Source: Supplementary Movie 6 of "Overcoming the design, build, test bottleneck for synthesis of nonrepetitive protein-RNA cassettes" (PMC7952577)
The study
The authors measure and model which RNA hairpins are bound by the coat proteins of phages MS2 (MCP), PP7 (PCP) and Qβ (QCP). They build RNA cassettes of ten different binding sites and test them in living cells with coat proteins fused to fluorescent proteins.

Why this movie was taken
It is a control with a non-matching pair. Human U2OS osteosarcoma cells were transiently transfected with QCP fused to three blue fluorescent proteins (QCP-3xBFP) and a CMV-driven cassette labelled 10xMS2-noWT, apparently ten MS2-type sites without the wild-type site, intended for MCP. Blue reports where QCP-BFP is; grey appears to be the transmitted-light (DIC) image, merged in one panel. Not every cell need express the protein. Epifluorescence, ×40 oil objective, a single Z-plane, 37 °C; the methods give 1.5 s exposure and 30 s between frames. The file has 31 frames, so about 15 min if that interval applies. No clock or scale bar is visible in the frames supplied.

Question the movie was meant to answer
How is the blue signal distributed in cells given this protein and cassette, does it change over time, and how does it relate to features in the DIC image?

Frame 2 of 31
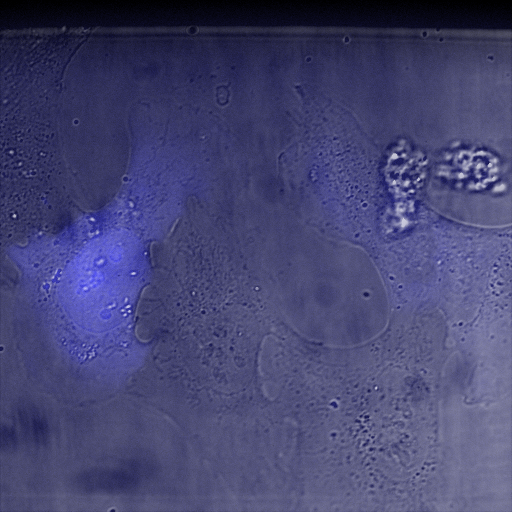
QCP-3xBFP is a phage RNA-binding protein that folds as a dimer and grips a short RNA hairpin; three BFPs on each subunit make it visible. When a transcript carries many matching hairpins, coat proteins crowd onto it and each RNA, or cluster of RNAs, stands out as a spot above the unbound pool. Here the CMV-driven cassette offers hairpins chosen for MCP, so the test is whether QCP ignores them and stays dispersed.

Transfection has produced very unequal expression: one spread U2OS cell carries strong signal, neighbours carry little, and others look negative. In the strong expresser, QCP-BFP fills the cytoplasm and steps up by roughly a fifth or more across the DIC-visible nuclear envelope. Such a large fusion should not diffuse readily through nuclear pores, so import is probable, although the thicker cell centre also adds light and the weak expressers show no nuclear brightening. Within the nucleus, a granular patch and round bodies are brighter than the nucleoplasm in BFP itself, not just in DIC relief; the round bodies look like nucleoli.

A dark granule cluster beside the nucleus also shines in the BFP channel. So does a dark granule in a neighbour otherwise at background, so these are probably autofluorescent lysosomes rather than RNA spots, though QCP could add to the cluster. Bright refractile granules lack extra signal and are probably lipid droplets. Two highly refractile clumps nearby are probably dying cells.

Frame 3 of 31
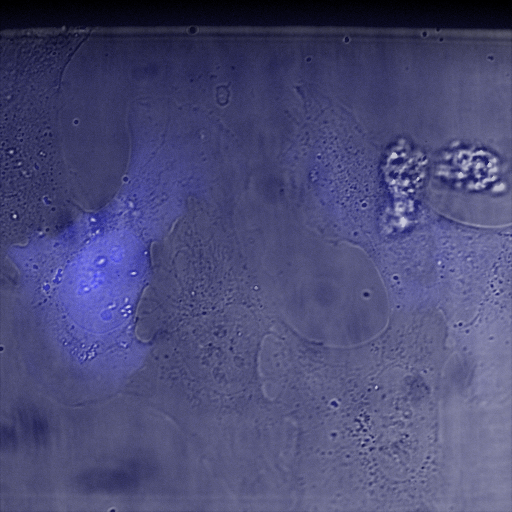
The strong expresser keeps its QCP-3xBFP in the same steady pattern, with diffuse cytoplasm, a brighter nuclear region and no new spots. Individual proteins probably diffuse far within one interval (about 30 s), so an unchanged pattern reflects balanced exchange rather than immobile molecules. The granular nuclear patch and round bodies hold their positions relative to the envelope. That fits nucleoli, which are anchored in chromatin, but a transcription site would also stay put, so their stillness does not settle whether any RNA is bound.

The cytoplasm is more active. A few refractile granules beside the upper edge of the nucleus have rearranged, while the clusters to the side and below barely move. This patchy movement suggests vesicles or droplets being carried or jostled one by one, probably along microtubules, rather than the whole cell shifting. In the weakly expressing cell, the sharp margin facing the centre has softened, possibly a ruffle flattening, though a slight focus change could do the same.

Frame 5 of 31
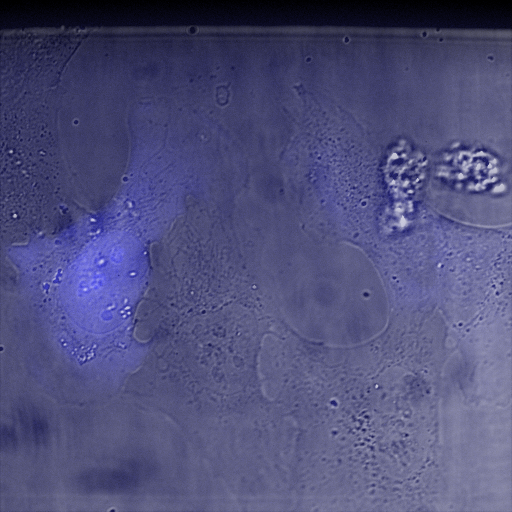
The strong expresser still keeps its QCP-3xBFP diffuse in the cytoplasm and brighter over the nucleus. No new spots have formed, and the nuclear patch and round bodies stay in register with the envelope, as expected if QCP mostly ignores this cassette. Diffuse signal alone cannot exclude weak or brief binding, nor does it show that the cassette is transcribed. At the tip of the cell's long upper arm, a faint brighter band is just starting to show along the margin.

The clearest motion is in the apparently non-expressing neighbour, where a dark granule travels toward the border with the expresser, making a longer first step and a shorter second one. A directed but uneven run like this suggests an organelle hauled along a microtubule by motors that pause or detach. The granule glows in the BFP channel although its cell is otherwise at background, so it is probably an autofluorescent lysosome; lipofuscin, the residue of incomplete lysosomal digestion, is known to fluoresce (PMC10740933). Point-like signal here therefore need not mean coat protein on RNA.

The cells also remodel their margins. A crisp fold appears at the expresser's lower contact edge while an upper one fades, and a curved thin margin shows beside the weak expresser. Actin-driven lamellae are probably ruffling and readjusting locally, although small focus shifts may contribute.

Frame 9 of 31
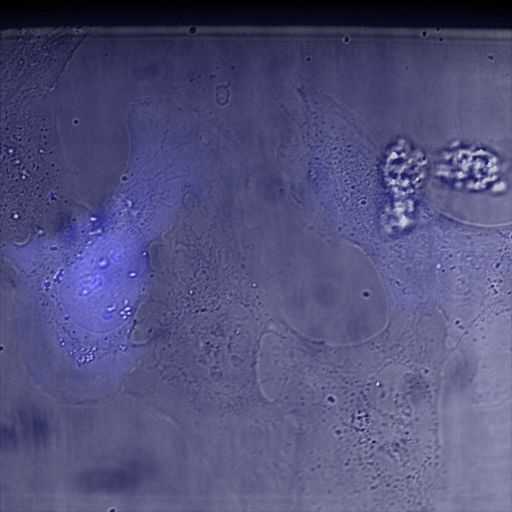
The apparently non-expressing neighbour reverses its cargo. The same dark granule, identifiable by its BFP-channel glow, moves back away from the border with the expresser in one step, then mostly lingers there while changing outline. Many vesicles carry both dynein and kinesin, so a switch in the engaged motor would explain this, though jostling or rotation of a small cluster remains possible.

The strong expresser brightens the tip of its long upper arm: a soft band of QCP-3xBFP along the margin strengthens within about a minute, peaks, then eases slightly without disappearing. Its breadth and its position on the edge suggest a thicker fold of cytoplasm rather than an RNA spot, although one fluorescent protein cannot settle this. The cell also adjusts its other edges without moving its nucleus. A straight fold at the side contact becomes a concave rim within two or three intervals, the lower lamella gains a clearer margin, and on the opposite side the rounded contact lobe becomes more pointed. Local actin protrusion and membrane tension probably drive these changes.

QCP-3xBFP forms no new discrete spots. The nuclear patch looks crisper in DIC, but its BFP brightness relative to the nucleus is unchanged, so this is not added RNA binding.

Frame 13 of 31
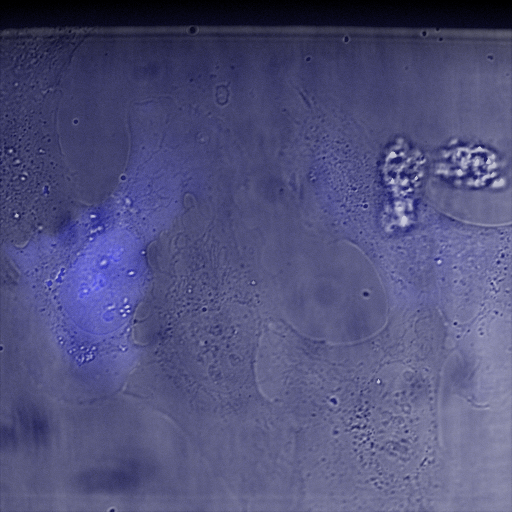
The strong expresser still shows no new discrete QCP-3xBFP spots, which remains consistent with weak or no stable recruitment to this cassette. Its signal fades slowly: the nuclear region loses nearly a tenth over these four intervals and is about an eighth below its starting level, and the weak expressers have dimmed in similar proportion since the start. Parallel loss in separate cells is what bleaching by repeated exposure would give, so it need not mean protein turnover or export. The lower lamella and long upper arm hold nearly steady over this interval; the lamella looks darker at the end only because a soft transmitted-light shadow crosses it. The bright band at the arm tip weakens but persists. The nuclear patch stands out less in DIC, yet keeps its brightness relative to the nucleus in BFP, so that change is optical.

The non-expressing neighbour carries its dark granule slightly farther from the shared border, extending the earlier reversal and making purely random jostling less likely. In another apparently non-expressing cell, the granules beside the nucleus spread from a compact cluster into a looser arrangement, probably through separate organelle movements. The strong expresser's outer side margin also acquires a short fold, consistent with local ruffling while its nucleus and cell body stay put.

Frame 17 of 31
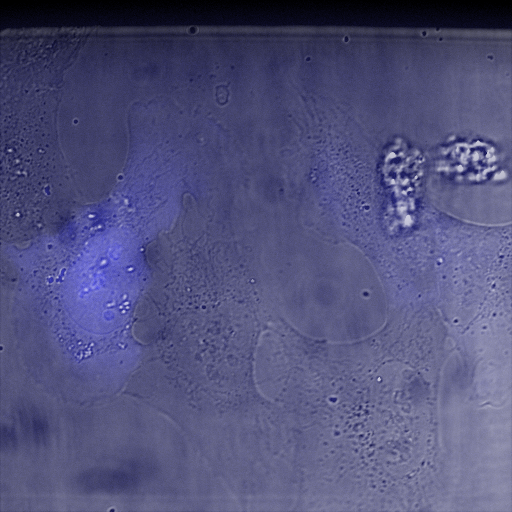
The strong expresser is still reworking its edges while its QCP-3xBFP stays dispersed. The long upper arm ends in a nearly straight margin at first, but by the end of the interval this margin is scalloped; small actin protrusions and retractions probably reshape the tip, where a faint band of brighter cytoplasm remains. Fine thread-like lines stand out more along the arm. They are wavy and rearrange from frame to frame, so they are more likely mitochondria spread along microtubules than stress fibres, which should be straighter and steadier; label-free imaging can show mitochondria by refractive index (PMC6922317). The outer side fold disappears within two intervals, as a transient ruffle would.

A dark granule appears in the expresser's side lobe within one interval and then stays nearly still. It lacks the clear BFP-channel signal of the perinuclear cluster, so it is probably a different organelle that moved in or entered the focal plane. The non-expressing neighbour's granule has stalled, wobbling without net travel.

Over the nucleus, a round body looks more sharply outlined in DIC but keeps its place; focus could explain this. No new QCP spots form, which adds no support for stable recruitment.

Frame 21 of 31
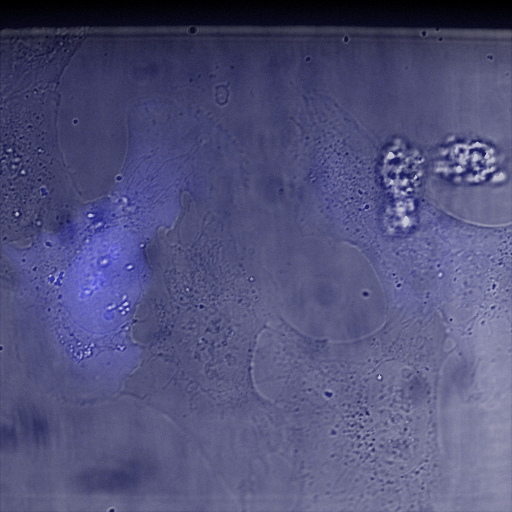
The weakly expressing cell is now moving individual organelles while its body stays still. A bright granule jumps along a thin fold near the cell's border within one interval, then stalls. Two intervals in, a dark granule shows up in the cytoplasm beside the large clear gap and then barely moves. Run-and-stall behaviour suggests motor-driven vesicles or droplets on microtubules, although the second granule may simply have come into focus. The fold itself fades as the granule settles, as a flattening membrane ridge would.

The strong expresser extends its thread-like organelles along the long upper arm: the longest thread now reaches out to a small body near the far side of the arm. Threads that lengthen and bend within a minute or two are probably mitochondria drawn along microtubules rather than stress fibres. The scalloped tip fades, although the band of brighter cytoplasm there recovers slightly at the end. The inner contact edge beside the arm becomes jagged with a brighter rim, probably local actin ruffling.

The round nuclear body has lost its crisp outline, which favours focus as the cause of its earlier sharpening; it remains brighter than the nucleoplasm in BFP. QCP-3xBFP still forms no new spots, so the pattern remains consistent with little stable recruitment to the cassette.

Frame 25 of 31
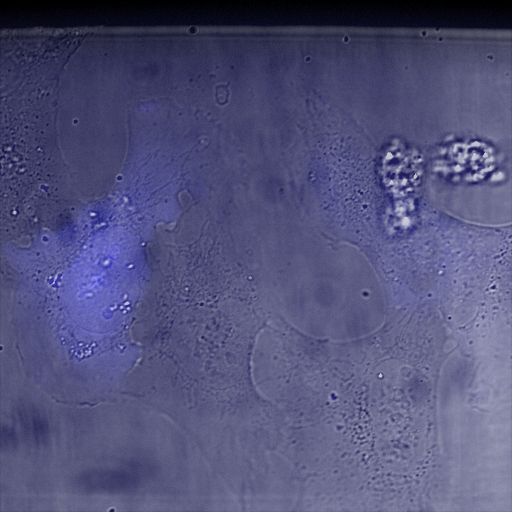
The strong expresser is probably folding the tip of its long upper arm again. The margin first becomes sharply outlined, then the faint band of QCP-3xBFP that has lingered there brightens into a compact patch and stays bright. This is the second such rise, after a similar one near 2.5 to 3 min. Since it follows the edge each time, far from the nucleus, a thicker pocket of cytoplasm is likelier than RNA-driven accumulation, though a transmitted-light image with one fluorescent protein cannot exclude the latter.

The same cell reshapes its inner contact edge: the pointed notch beside the arm becomes a blunt, nearly square pocket, and the jagged rim below it settles into a broader ledge, leaving a small expresser lobe between them. Its lower contact edge and lamella gain crisp folds late on. Local actin protrusion and retraction would explain this with the nucleus stationary, although focus may sharpen the lower folds. Within the arm, the thread-like organelles shift and begin to fork.

Elsewhere, a dark granule in an apparently non-expressing cell, which also glows in the BFP channel, pauses and then shifts toward the nucleus-side granule cluster; the step is within the range of its earlier wobbling. The nuclear pattern holds, with no new spots.

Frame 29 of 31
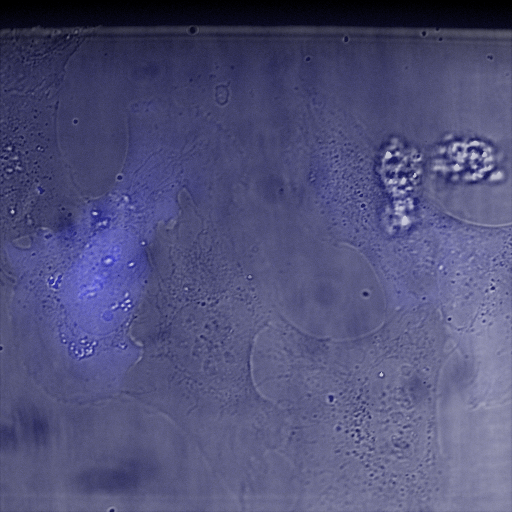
The strong expresser is still rearranging its borders, which helps interpret the bright patch at the tip of its long upper arm. That QCP-3xBFP patch loses its compact form and spreads into a fainter, ridged band along the margin, as the earlier brightening there also faded. This supports a fold or thicker pocket of cytoplasm that is flattening, and weakens the case for RNA-driven accumulation; bleaching alone is too slow to explain the dimming.

A crisp fold in the lower lamella fades, as a short-lived ruffle would, while the lower contact edge curls into a bright hooked rim. On the side lobe, a thin rim closes around a small clear space late in the interval. The blunt pocket beside the arm changes shape repeatedly and ends pointed, so that edge is probably fluctuating through local actin protrusion and retraction. Beside the weak expresser, the wavy rim of the large gap smooths within two intervals and stays smooth.

The nuclear pattern holds, and no lasting new QCP spots form in any expressing cell, still consistent with little stable recruitment.

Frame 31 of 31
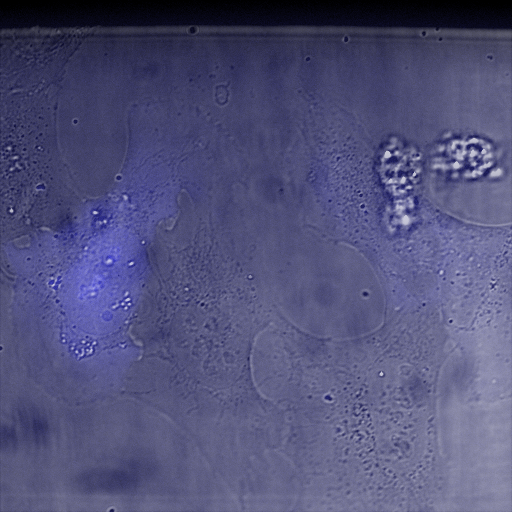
The strong expresser finishes flattening the tip of its long upper arm: the ridged QCP-3xBFP band fades within one interval and is nearly gone by the end. A band that twice brightened and weakened along a reshaping margin was most likely a temporary fold of cytoplasm rather than an RNA assembly. Beside the arm, the contact edge now curls around a small clear pocket with a brighter rim, as expected if actin protrusion and retraction keep reshaping it.

The weak expresser's rim did not stay smooth: a wavy extension appears at the upper side of the large gap and persists, probably renewed ruffling, though focus may help reveal it.

The nuclear pattern is unchanged, and no lasting new QCP spots appear. Over the whole movie, QCP-3xBFP in the strong cell stays diffuse, brightest over the nucleus and its nucleolus-like bodies, and dims by about 30% while organelles and margins move; the weak expressers dim by a similar fraction, which points to bleaching. The point-like signals that last are dark granules beside the nucleus, of a kind also found in cells without QCP. This is consistent with little stable recruitment to these MS2-type sites. Without a readout of the cassette RNA, absence of spots cannot by itself prove absence of binding.

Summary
QCP is a dimeric phage coat protein that grips a cognate RNA hairpin. Many occupied hairpins on one transcript, or clustered transcripts, would make spots above the free QCP-3xBFP pool. At 30 s per frame, the movie lasts about 15 min. Throughout, one strong expresser keeps its protein diffuse in the cytoplasm, brighter over the nucleus and brightest in nucleolus-like bodies, while weaker cells stay faint. The nuclear signal falls about 30% and the weak cells dim by a similar fraction, probably by bleaching. No lasting new spots appear.

The cells remain active around this stable pattern. A neighbour's dark granule moves toward the expresser and then back (about 1–6 min), as expected of motor-driven cargo. Contact edges and lamellae fold and flatten, probably through actin and membrane tension, and thread-like organelles, probably mitochondria, extend along the expresser's upper arm. The tip of that arm brightens twice, at about 2.5–3 min and 11.5–12 min, and the band has nearly vanished by 15 min. Because it follows the margin, a temporary cytoplasmic fold is likelier than an RNA assembly.

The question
The movie answers the localisation question clearly: the strong expresser distributes QCP-3xBFP diffusely, with more signal over the nucleus (frames 2, 5, 17 and 31), and this pattern barely changes apart from fading. The signal steps up at the DIC-defined envelope, and the granular patch and round bodies are brighter in BFP itself. A dark granule cluster beside the nucleus also shines in the BFP channel; similar granules shine in non-expressing cells, so it is probably largely autofluorescence, though a QCP contribution is not excluded.

It answers the binding question only partly. The absence of lasting new spots fits little stable recruitment to the MS2-type sites. In the study's QCP-BFP movie with the 10xQβ-PP7 model cassette (Supplementary Movie 5), a compact cluster beside the nucleus is at least three times brighter than the cytoplasm, and the MCP-BFP movie with a matching cassette (Supplementary Movie 1) shows cytoplasmic puncta; no comparably bright spot forms here. Still, cassette RNA is not visible, and one strong cell dominates the evidence.

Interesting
The strong expresser's nucleolus-like bodies hold up to about a third more QCP-3xBFP than the nucleoplasm. Similar bodies stand out in the Qβ-PP7 cassette movie, so this probably does not depend on the cassette; in the MCP-BFP movie the nucleus is dark. Binding to ribosomal RNA helps hold some RNA-binding proteins in nucleoli (L22, PMC2668802), and QCP may do the same. I am fairly sure of the enrichment and unsure of the cause. A nucleolar marker, a cassette-free control and an RNA-binding mutant of QCP would test it.

Two apparently non-expressing cells near the centre widen a narrow clear gap between them (frames 2 to 31), mostly because one rim retreats steadily, by about a tenth of the expresser's nuclear length. Their contact may be retracting under contractile tension, perhaps encouraged by light exposure. I am fairly sure of the widening but not its cause. Myosin II inhibition and lower light doses would separate these.

The non-expressing neighbour's granule reverses, then stalls, suggesting competition between opposing motors. Its glow in the BFP channel lets it be followed throughout and barely fades, unlike QCP-3xBFP, so it is probably an autofluorescent lysosome. Imaging untransfected cells, with a lysosome dye and nocodazole or dynein inhibition, would test its identity and its transport.

